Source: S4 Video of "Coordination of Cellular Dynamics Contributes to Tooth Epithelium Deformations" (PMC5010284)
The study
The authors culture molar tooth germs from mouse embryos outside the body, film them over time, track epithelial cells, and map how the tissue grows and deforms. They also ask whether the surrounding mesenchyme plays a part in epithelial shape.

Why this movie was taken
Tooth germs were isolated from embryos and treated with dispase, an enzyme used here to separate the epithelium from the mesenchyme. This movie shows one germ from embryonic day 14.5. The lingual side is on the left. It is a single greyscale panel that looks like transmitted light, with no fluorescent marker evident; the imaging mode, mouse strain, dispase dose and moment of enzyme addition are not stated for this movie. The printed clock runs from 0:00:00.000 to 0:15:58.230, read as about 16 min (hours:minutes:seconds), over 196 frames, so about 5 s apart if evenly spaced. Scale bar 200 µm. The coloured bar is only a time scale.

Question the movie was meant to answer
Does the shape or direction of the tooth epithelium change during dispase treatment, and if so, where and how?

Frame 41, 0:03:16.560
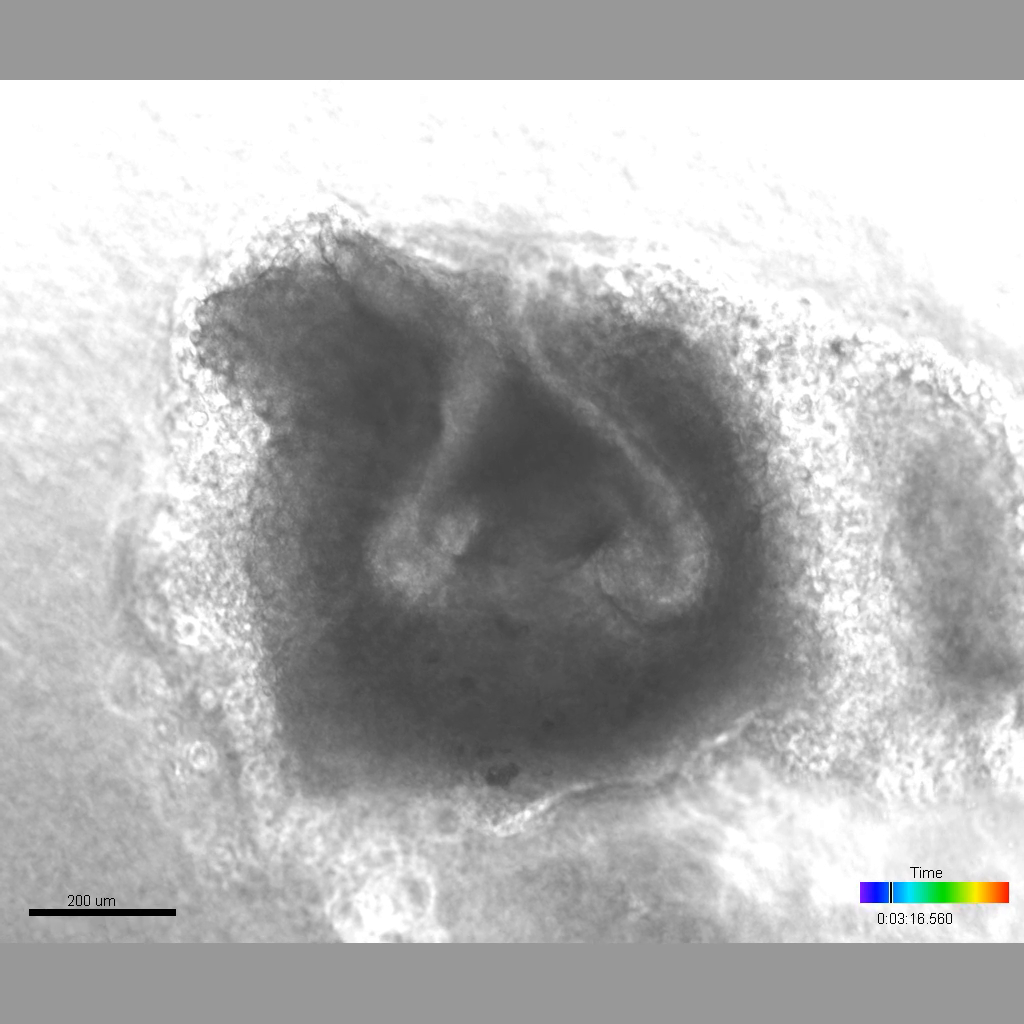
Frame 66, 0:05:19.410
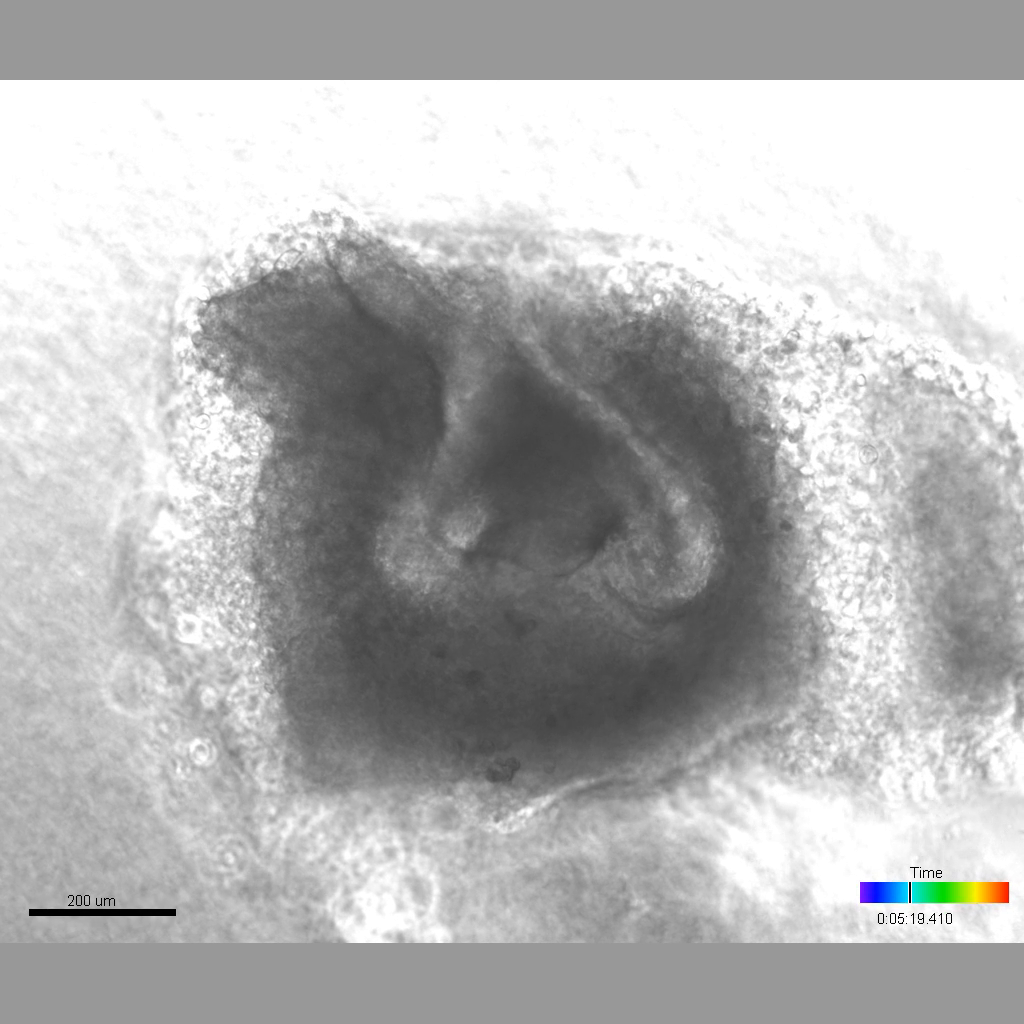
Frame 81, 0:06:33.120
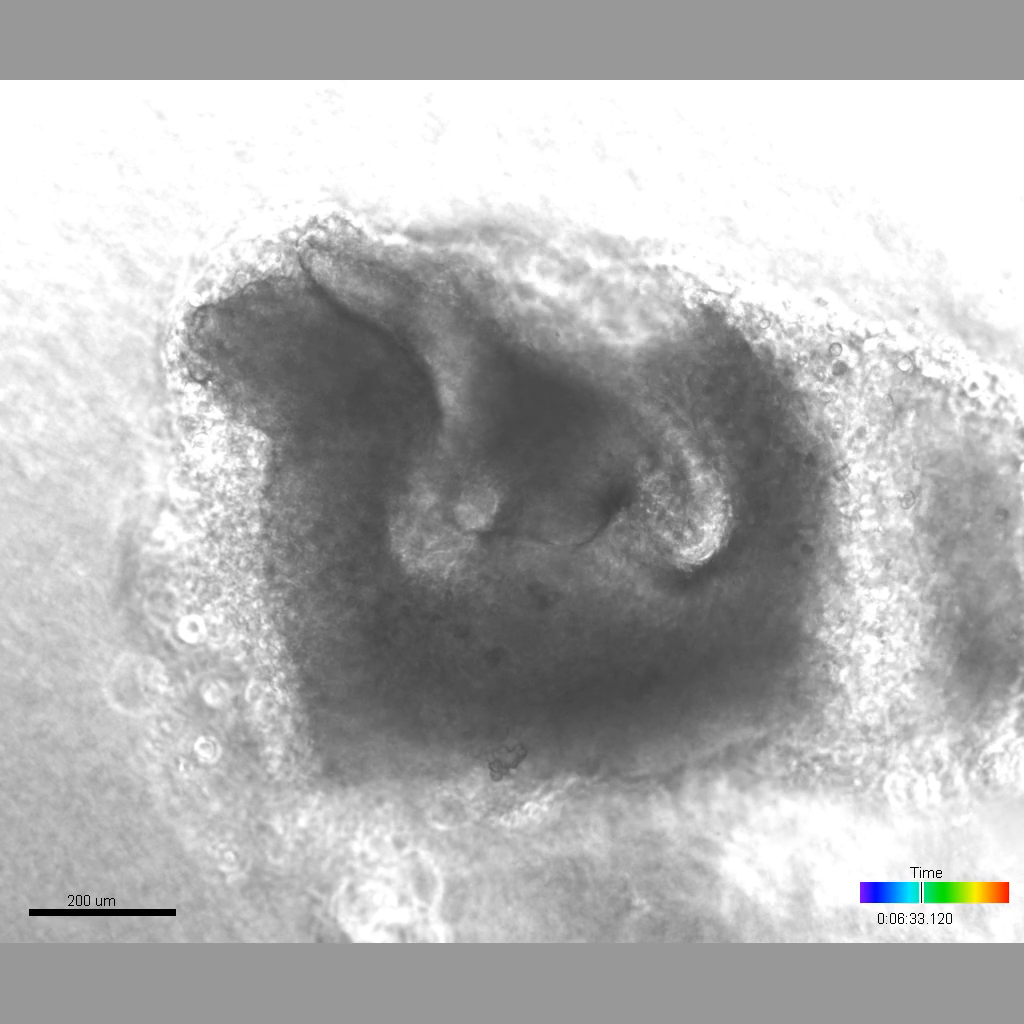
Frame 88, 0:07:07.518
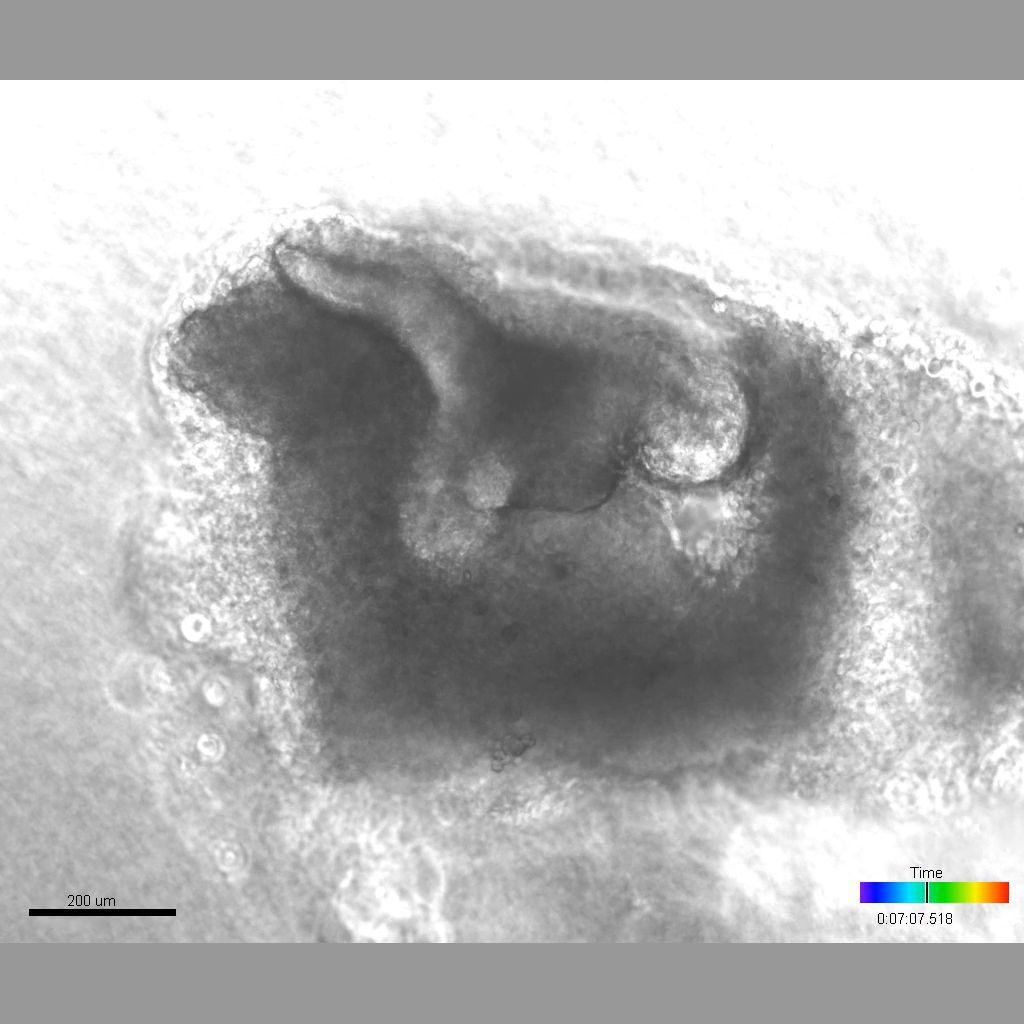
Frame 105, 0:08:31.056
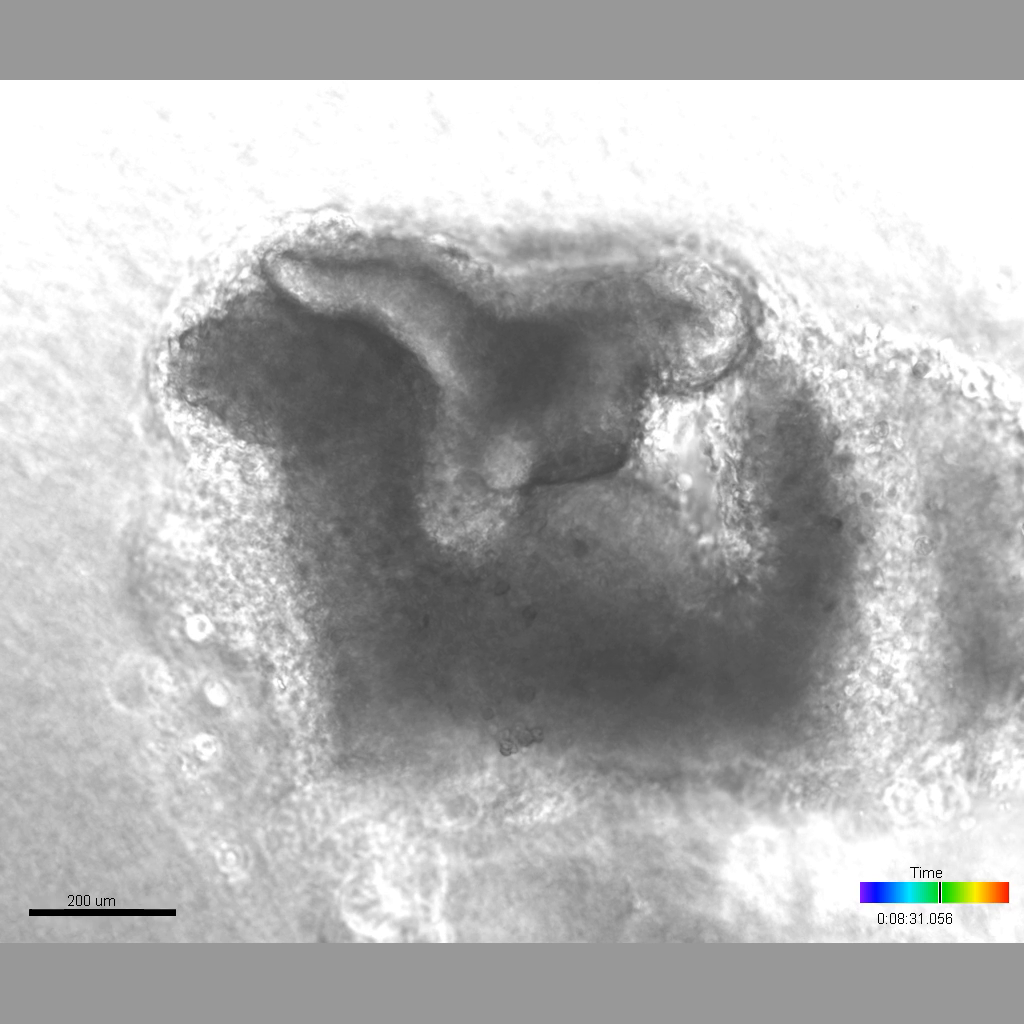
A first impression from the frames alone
The mesenchyme beside the neck parts before the loop visibly slips from its bed. Seen: between frames 73 and 79 a pale notch opens beside the neck while the buccal loop is still seated. A clear pocket under the loop is evident only by about frames 84 to 88. Inference: the main load-bearing element may be a continuous collar of mesenchyme closing over the oral side of the arm, with the basement membrane under the loop failing second. That differs from the simple view that dispase releases the sheet by cutting the basement membrane. The loop and outer mesenchyme start moving within about 10 s of each other, so causation is open.

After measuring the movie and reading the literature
Tooth epithelium peels free, neck side first
In one embryonic mouse tooth treated with a separating enzyme, the tissue on the cheek side slipped off the epithelium beside its neck about 15 to 40 seconds before the epithelial loop left its bed, which is a finer-timed view of a peeling and recoil already published by another group.

What cannot be tested comes first. The paper has one dispase movie of one germ, in one plane, without a matrix label, so neither cause nor repeat can be judged here.

The cap-stage molar epithelium is a sheet with two loops sunk into mesenchyme, and in this film the buccal one breaks free. The first reader asked whether the mesenchyme beside the neck gives way before that loop leaves its bed.

In this germ it does. The area beside the neck brightens at frames 76-77 and the area under the loop at 84-85, about 39 s later. Of 18 sites along the border, all 14 from neck to lower side slip by 11 µm at frames 74-77, and all 4 round the tip and inner face at frames 80-84. The arm hardly rotates before frame 80 and has turned about 12 degrees by frame 88. Patches within one tissue move apart less, except in the bending epithelium, whose null equals the tip's signal before frame 77. Slow slip runs from the first frame and then accelerates smoothly, which argues against a knock.

Some results went against a stronger reading. Along the arm and side the order weakens under stricter thresholds, so I claim two steps, not a travelling front. The loop tip sharpens twofold at frames 76-78, so a depth change or sliding cover could hide an earlier gap.

The explanation is partly supported. The mesenchyme springs outward, which suggests stored stress. But slip follows the outer edge of the epithelium and is mostly parallel to it, within about 20 µm of where the basement membrane should lie. No torn band of mesenchyme is seen. The film does not oppose the ordinary view that dispase weakens this boundary; it suggests the boundary fails in steps. Enzyme access could set the order.

The source paper shows only before and after stills and gives no dispase protocol in its Methods. A later paper reports one-sided peeling, mesenchymal recoil and loop reorientation in six E14.5 slices, and proposes tension in the follicular mesenchyme. Another found, at the bell stage, that removing the capsule left the shape while cutting the papilla released the loops, which weighs against a collar as main support.

What remains new is timing in one germ. I rate it an accurate observation of known behaviour. Measuring the published six-germ video the same way, and cutting capsule or papilla without enzyme at E14.5, would settle it.

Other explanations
1. Load-bearing oral-side mesenchymal collar tears, basement membrane second (first reader; about 12%). Its decisive test, cutting the collar without enzyme at E14.5, cannot be run here. For: neck slip precedes rotation; mesenchyme recoils; the Marin-Riera model puts tension in follicular mesenchyme. Against: opening follows the boundary and is mostly parallel slip, no torn band seen; Jones 2024 removed the capsule at a later stage and shape held, while papilla cuts released the loops.
2. The bed/papilla is the main holder and neck slip is only a parallel event (about 30%, overlaps with the best reading). For: 4 of 4 tip/inner sites release at f80-84, just before the large rotation at f86-88; Jones 2024. Against: the loop and bed already move up together from f76, after the neck slip.
3. Uneven enzyme access sets the order (cannot be separated; dose and entry time not given).
4. Knock or flow (about 5%). Against: smooth acceleration over about ten frames; far-left debris moves about 3 px f73-79. Loose debris on the right moves with the mesenchyme.
5. Out-of-plane motion or overlying tissue makes the loop look seated too long (about 12%). For: tip sharpness doubles f76-78. Against: slip measured by texture on both sides of the tip stays small until f77; the lingual loop's sharpness is steady. No z-stack, so not excluded.

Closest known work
Nearest: PMC5843354 (Marin-Riera 2018; opened). Same: E14.5 thick frontal slices in dispase, filmed; follicular mesenchyme on one side peels off, mesenchyme recoils to the other side, loops detach and turn to about 180 degrees, n = 6; tension in follicular mesenchyme proposed. Differs: loop detachment described as 'at the same time', no second-scale order along the boundary. Its video was not viewed.
PMC12079774 (Jones 2024; opened): later bell stage; capsule removal leaves shape, papilla cut springs the loops. Argues against a collar as main support; no filmed peel.
PMC4784948 (opened): placode stage, freed epithelium bends elastically within 150 s; no loop or bed.
PMC13226030 (opened): stronger lingual collagen I, collagen IV discontinuities near cervical and buccal regions at E13.5; no mechanics.
PMC6761786: listing only.
Left as new: timing of neck slip, bed release and rotation at about 5 s resolution in one germ.

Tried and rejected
My first wording, a peel front travelling from neck to inner face, is narrowed to two steps: with 18 sites the order within the arm and side weakens and is not significant at 16 px. One arm site gave 74 at 8 px but 81 at 12 and 16 px, probably lost texture. Tracking with an 8 px search saturated; repeated wider. Patch pairs first placed in the epithelial core were re-placed across the interface. Thresholds of 3-4 px do not separate tip from neck, since epithelial bending gives as much. Dense optical flow was too smooth across the slip plane. S5 and S2 are untreated, at other scales, and no control for this event. Search for filmed peeling order found nothing relevant. Not runnable here: cuts without enzyme, matrix labels, z-stacks, a second germ.

